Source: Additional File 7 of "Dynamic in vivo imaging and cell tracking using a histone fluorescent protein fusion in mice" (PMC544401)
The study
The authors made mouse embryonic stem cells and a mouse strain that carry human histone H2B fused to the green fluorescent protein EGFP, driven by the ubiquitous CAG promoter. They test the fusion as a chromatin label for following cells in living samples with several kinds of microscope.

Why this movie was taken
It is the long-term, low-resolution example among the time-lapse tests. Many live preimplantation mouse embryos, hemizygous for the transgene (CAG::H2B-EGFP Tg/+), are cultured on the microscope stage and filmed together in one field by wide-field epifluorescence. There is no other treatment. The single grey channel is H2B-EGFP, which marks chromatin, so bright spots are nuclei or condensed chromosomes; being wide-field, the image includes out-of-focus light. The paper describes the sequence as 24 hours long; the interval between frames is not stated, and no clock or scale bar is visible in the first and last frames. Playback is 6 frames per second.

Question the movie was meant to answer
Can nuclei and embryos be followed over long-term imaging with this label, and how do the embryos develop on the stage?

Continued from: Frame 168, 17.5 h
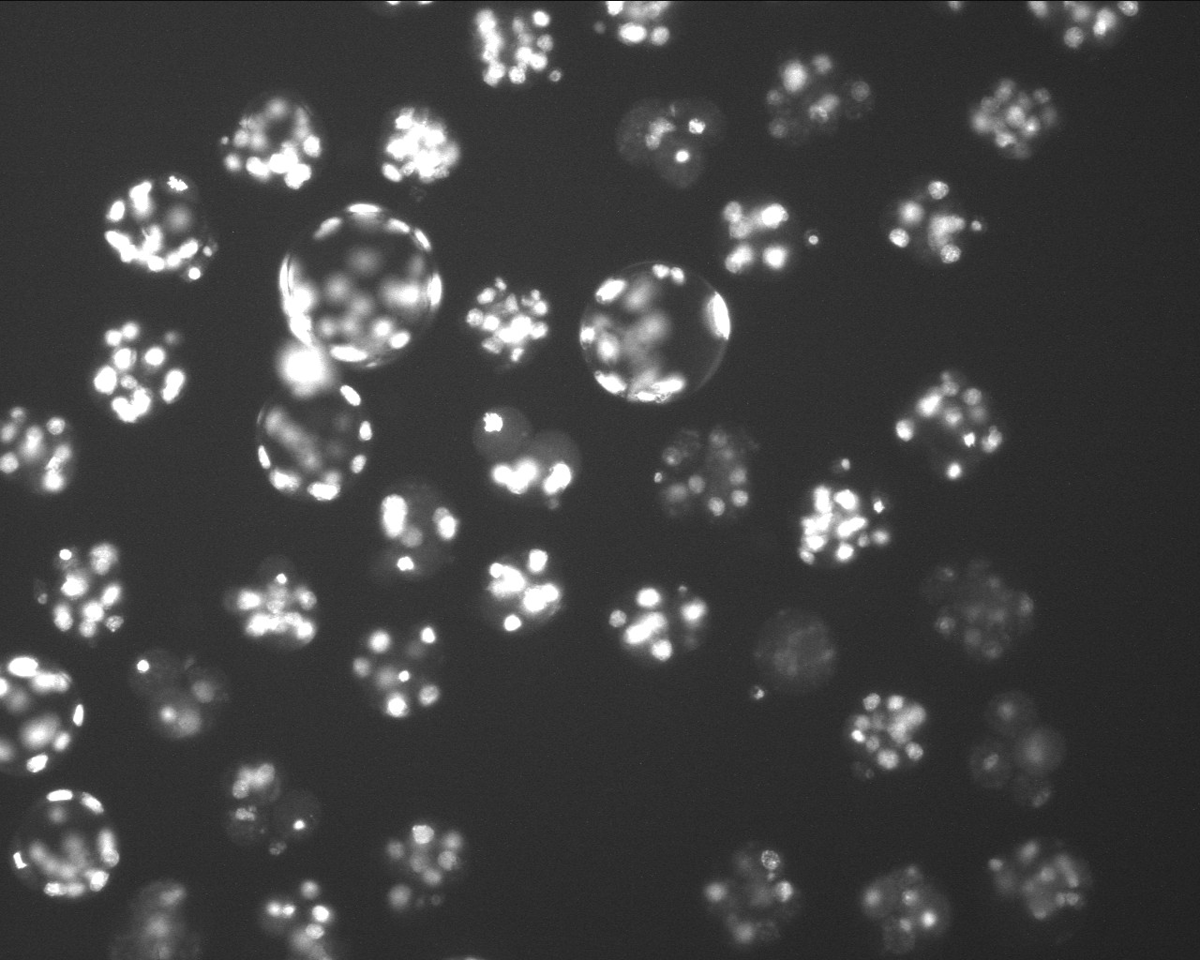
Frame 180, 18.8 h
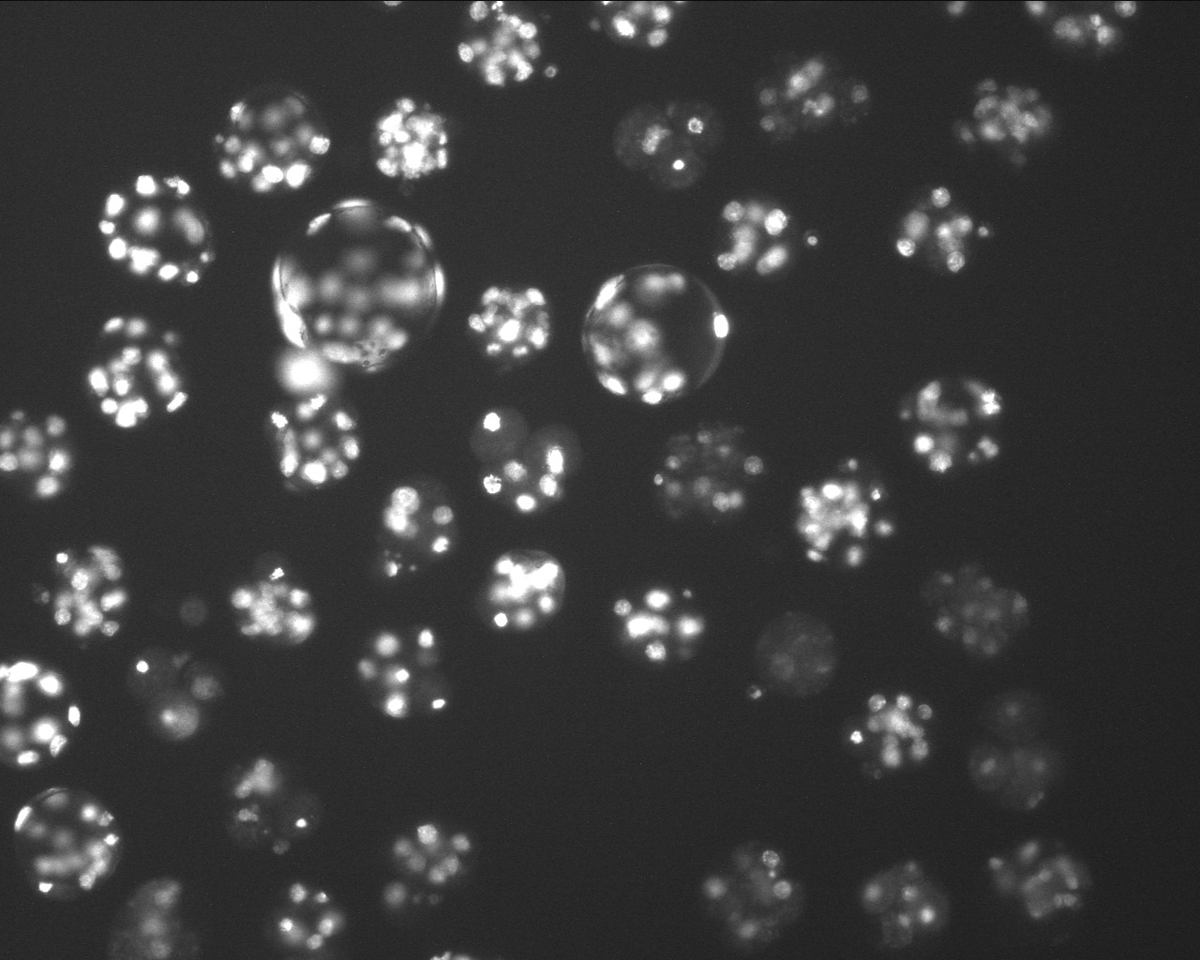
The blastocyst below the saturated mass collapses, repeating the fill-and-leak behaviour seen earlier at lower left. It stays expanded until about 18.3 h, then loses roughly a fifth of its width by 18.8 h, its rim nuclei crowding together and rounding up as wall tension falls. Two rim nuclei condense just before or as it shrinks and are ragged or compact by 18.6 h. Mitotic weakening of junctions is plausible, but the wall division in the second blastocyst at 15.4 h left its cavity intact, so mitosis alone is not enough.

The largest blastocyst widens slightly, while its neighbour slowly narrows after about 17.8 h. There a stretched wall nucleus shrinks to a small body that keeps a smooth edge, without ragged chromatin or sisters, so it may be turning edge-on or being compressed. A slower embryo at right rearranges its packed nuclei around a dim centre, probably starting to cavitate. The clustered mitotic figures between the large blastocysts give way to rounder nuclei, fitting mitotic exit.

The bulging cell remains condensed, as does the second hazy blastomere beside it, and a third cell there turns ragged, so slow mitosis is not confined to one cell of that embryo. In the embryo to its lower left, a compact body breaks into scattered pieces, more like fragmentation than anaphase. The diffuse embryo is unchanged.

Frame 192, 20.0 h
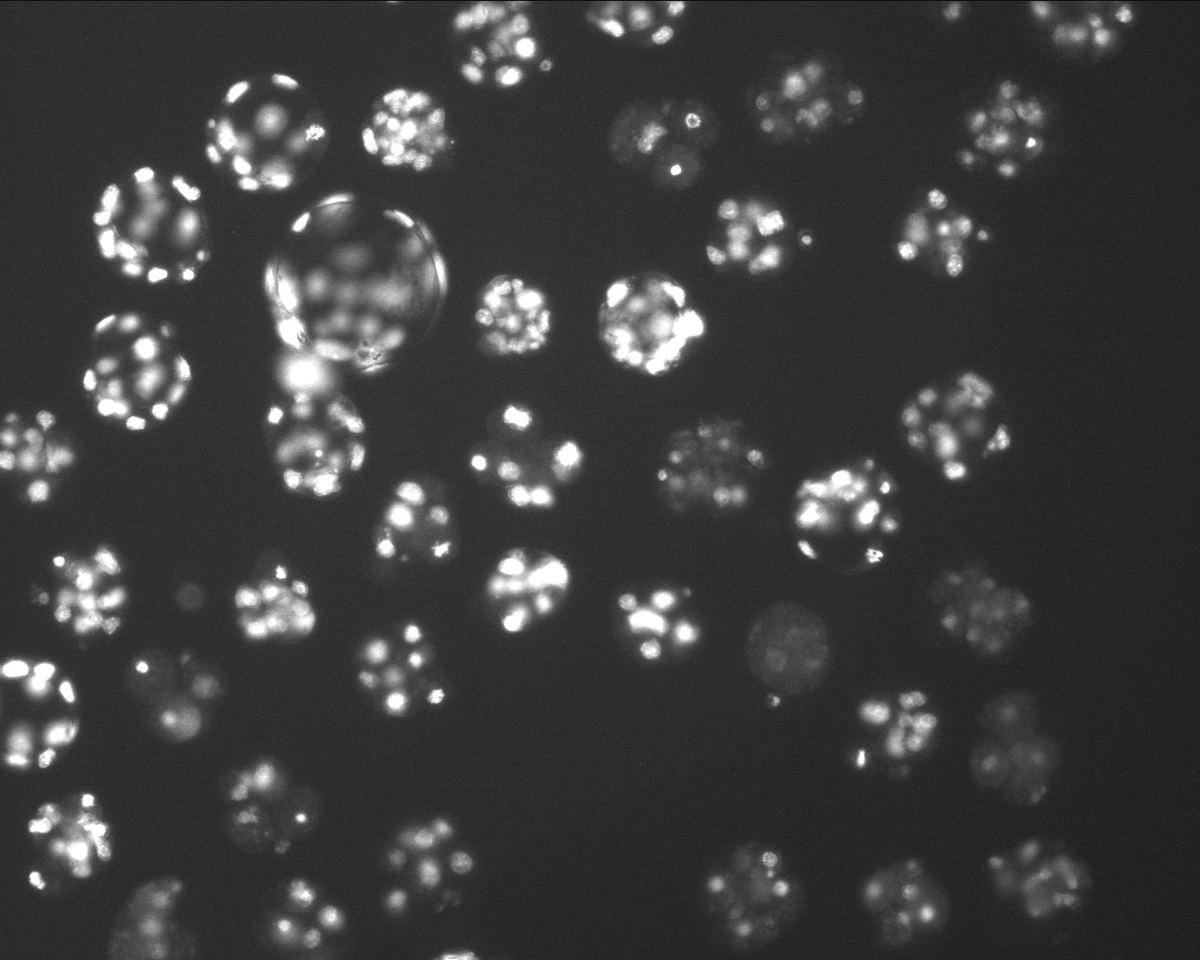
Collapse now reaches the second large blastocyst. It narrows slowly by about 8% from its maximum near 17.8 h, then loses nearly a quarter of its remaining width between 19.5 and 19.6 h, its nuclei packing together. The small body in its wall widens within that same step and keeps a smooth outline, so it was probably a nucleus turned edge-on or compressed in the stretched wall rather than a dividing or dying one. No mitotic figure is therefore evident at this collapse. The lower-left blastocyst contracts again between 19.6 and 19.8 h, while the one below the saturated mass slowly re-expands although one of its wall figures is still condensed, so its wall can reseal and resume pumping. The largest blastocyst holds its fluid.

Cavitation is spreading: nuclei flatten around clearer cavities in the upper-left embryos, and a bright embryo right of centre opens a dim space lined by rim nuclei, one of them ragged since about 19.0 h.

The small embryo between the large blastocysts loosens with ragged mitotic figures, then tightens into rounder nuclei by 19.8 h. In the bulging cell's embryo, the second hazy blastomere loses its haze by about 19.2 h around one larger nucleus. The bulging cell's chromatin lengthens from 19.6 h and becomes two-lobed as its haze fades too. Reforming nuclei may be recapturing free H2B-EGFP, favouring prolonged delay over the permanent arrest I suggested.

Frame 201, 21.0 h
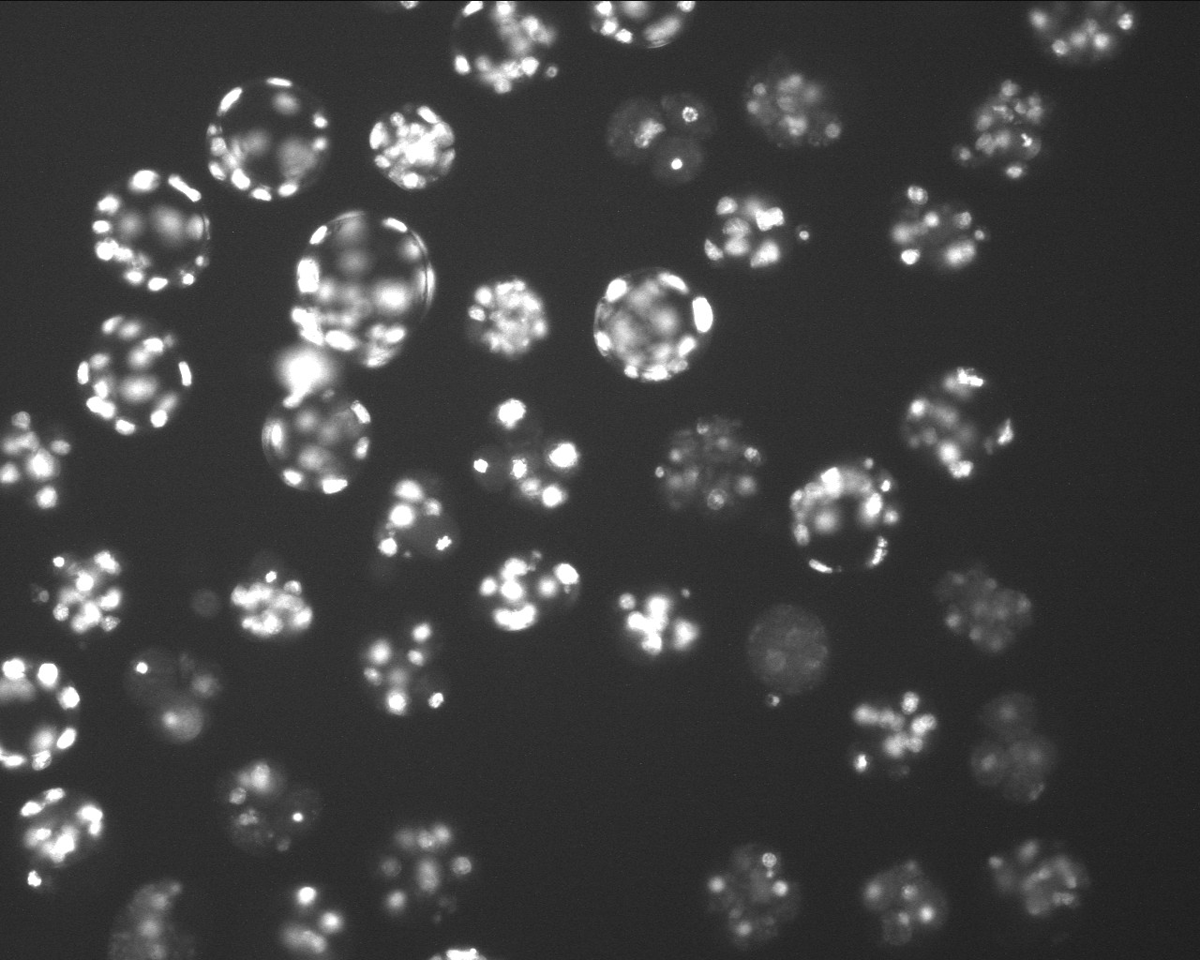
The largest blastocyst, which had kept its fluid while others leaked, now collapses too. It stays inflated through 20.3 h, loses roughly 15–20% of its width by 20.5 h, and has not recovered by 21.0 h. Its stretched wall nuclei thicken as tension falls. No clear mitotic figure precedes this collapse, so pressure exceeding junction strength, or wall contraction, may suffice.

The uppermost of the left-hand blastocysts provides another counterexample. A ragged rim figure compacts by 20.3 h and becomes two small bodies along the wall by 20.5 h, consistent with anaphase in the plane of the epithelium, yet the cavity holds. In the one below the saturated mass, a wall figure condensed since about 18.6 h gives way by 20.8 h to a single elongated nucleus without visible sisters, again while the cavity refills. Wall mitosis therefore need not cause collapse.

The second large blastocyst re-expands by about a tenth, and its once-compact wall nucleus is again large and elongated. Right of centre, the newly cavitating embryo's blastocoel clears, although a ragged wall figure there spreads into two unequal, beaded clumps from about 20.6 h, perhaps a faulty anaphase.

The bulging cell's two lobes round into one mass without visibly separating, suggesting mitotic exit without division, though overlapping sisters remain possible. The diffuse embryo is unchanged.

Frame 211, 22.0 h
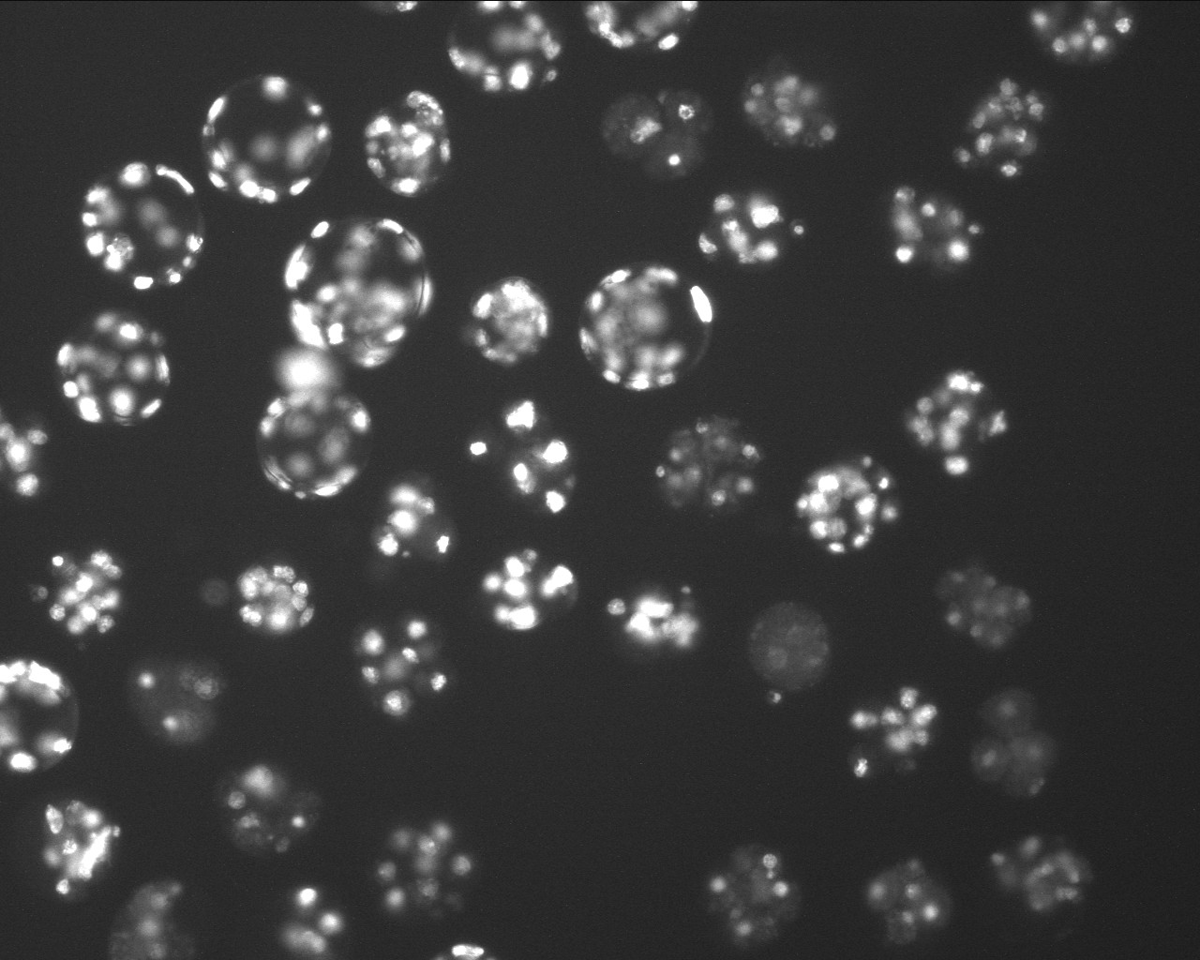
The newest cavity is also fragile: the embryo right of centre keeps its open blastocoel through 21.3 h, then by 21.5 h shrinks by roughly a fifth along its longer axis. Its nuclei crowd inward and remain crowded at 22.0 h. Its young epithelium probably leaked through a failing junction, though active contraction could have expelled fluid. A wall figure, ragged for over an hour and then stretched into unequal, beaded pieces, is still present as it collapses. A faulty division or dying cell may have weakened that wall, but the pieces had been there for most of an hour while the cavity held.

The second large blastocyst widens by about another tenth, its wall nuclei spreading, so refilling takes hours where emptying took minutes. The largest recovers only slightly. In the upper of the two far-left blastocysts, a ragged figure from 21.3 h becomes a broad speckled body while the cavity holds, again separating chromatin condensation from collapse, although that cell may be internal or dying.

The packed embryo beside the uppermost left blastocyst loosens after 21.3 h and shows dim gaps and rim nuclei, perhaps early cavitation. The small embryo between the large blastocysts also opens a dim gap bordered by rim nuclei, suggesting a small cavity. The diffuse embryo is unchanged.

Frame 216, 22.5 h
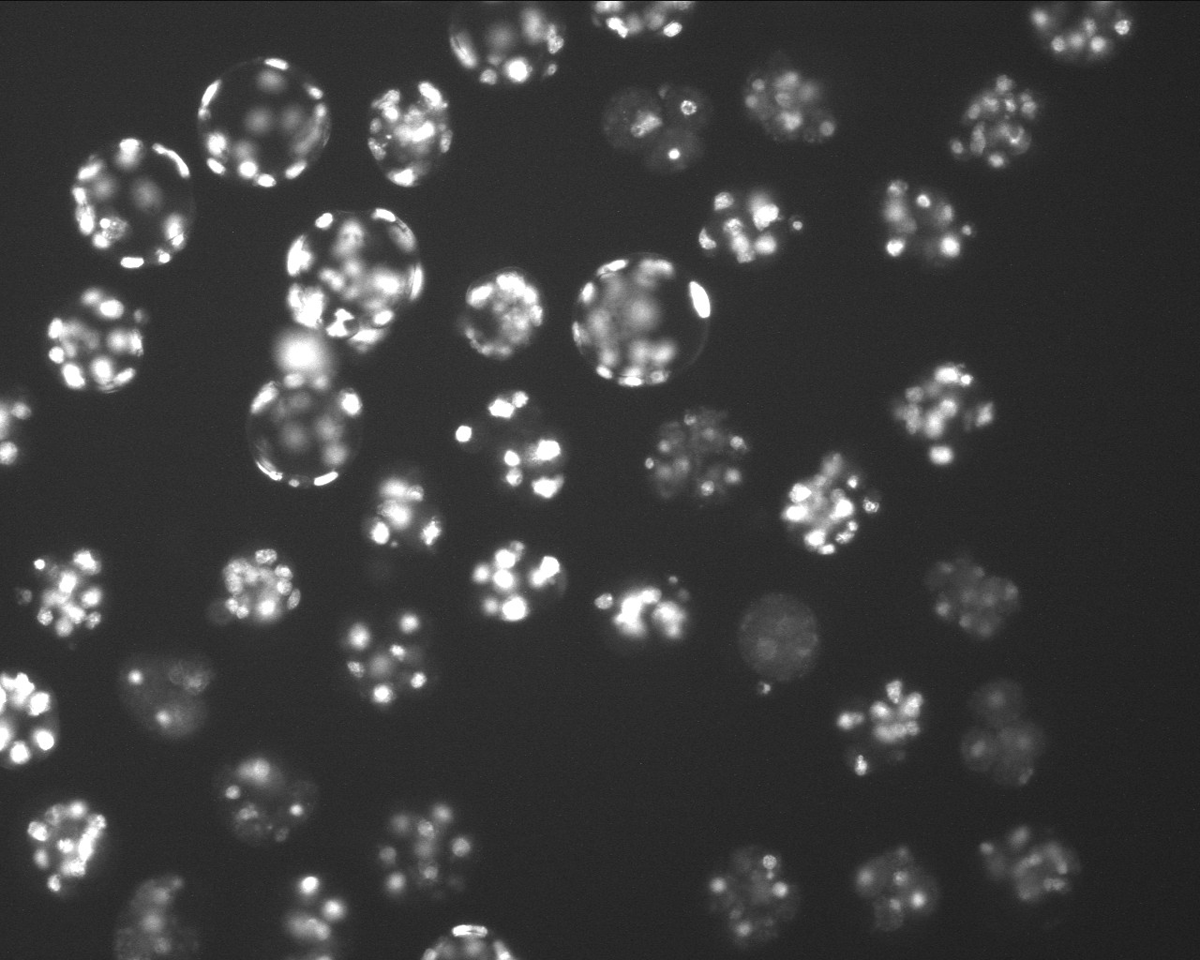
Fluid loss is now striking several blastocysts one after another. The one cut off by the left edge keeps a nucleus-lined cavity through 22.2 h, then collapses by 22.3 h, its nuclei packed and rounded. The lower of the two far-left blastocysts also narrows by about a tenth, mostly around then. The largest contracts by about 9% between 22.4 and 22.5 h, before it had refilled. Chromatin in its lower wall turns irregular and X-shaped just before this, perhaps in mitosis, though overlapping nuclei could look similar. The separate onsets suggest local junction failure or wall contraction within each embryo. Meanwhile the second large and uppermost left blastocysts widen slightly, so pumping continues.

Right of centre, the young blastocyst had begun to regain width but shrinks again from 22.2 h and loses most of its remaining dim interior, so it is leaking repeatedly.

Below the largest blastocysts, a slower embryo's compact nucleus becomes ragged by 22.4 h, consistent with prometaphase. The upper far-left blastocyst's speckled body persists, making delayed mitosis or death likelier than a brisk division. The diffuse embryo is unchanged.

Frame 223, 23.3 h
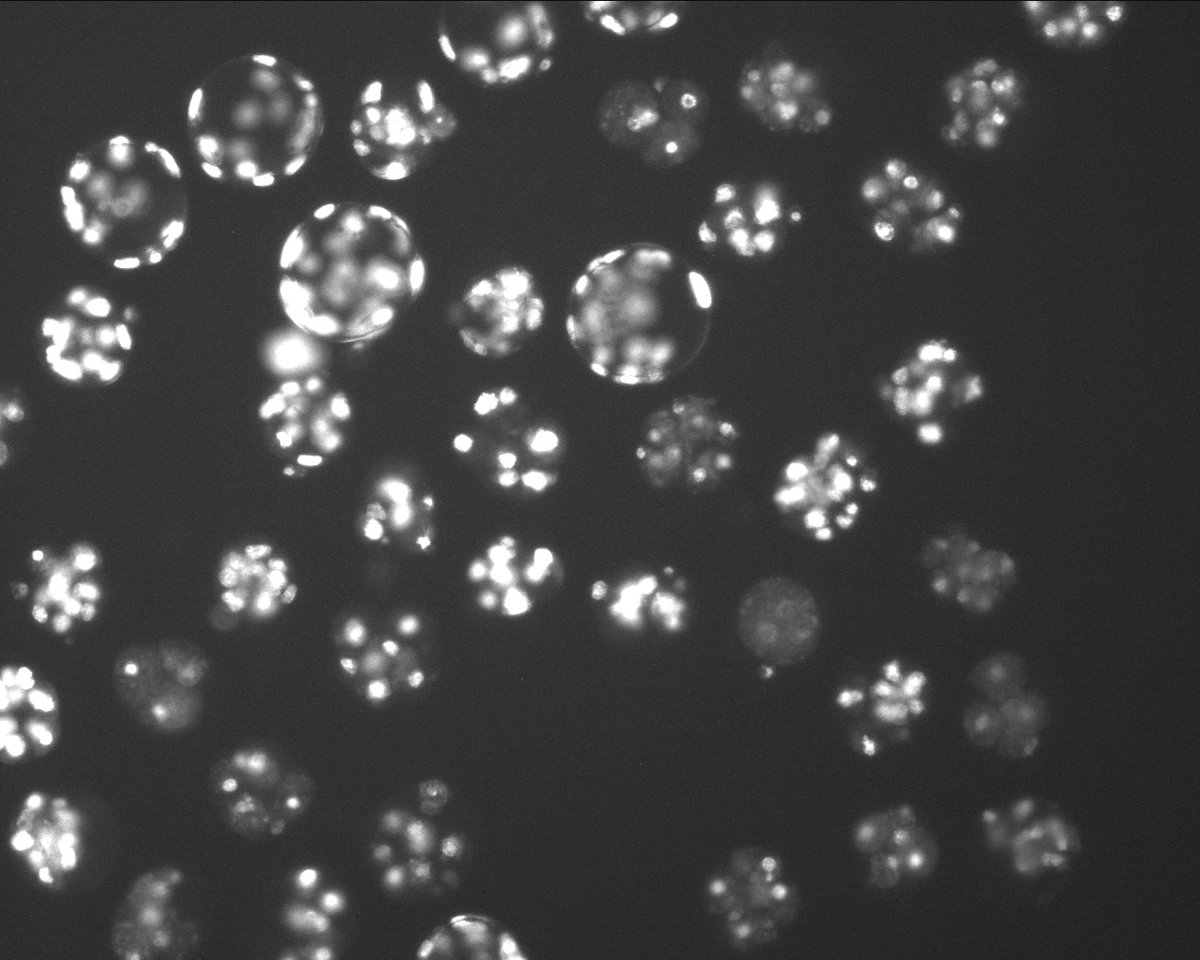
The blastocyst below the saturated mass collapses again, about four hours after its first leak. It stays inflated through 22.8 h, then loses roughly a fifth of its width by 23.1 h as its flattened wall nuclei thicken and crowd inward. No clear rim mitosis precedes this, so the repeat may reflect excess pressure, a weak junction or active contraction.

The largest blastocyst instead regains width after its brief contraction, and its irregular lower-wall chromatin is replaced by smoother, elongated nuclei by 22.8 h. This fits mitotic exit, though I cannot exclude overlapping nuclei separating. The second large one widens slightly. Beside the uppermost left blastocyst, the loosening embryo shows stretched nuclei around a dim gap, strengthening the case for cavitation.

In the slower embryo below, a ragged figure becomes two small, separated bodies by 23.1–23.2 h, consistent with anaphase. The upper far-left blastocyst's speckled body is no longer distinct; dim rounded bodies nearby could be its daughters or other nuclei. The diffuse embryo is unchanged.

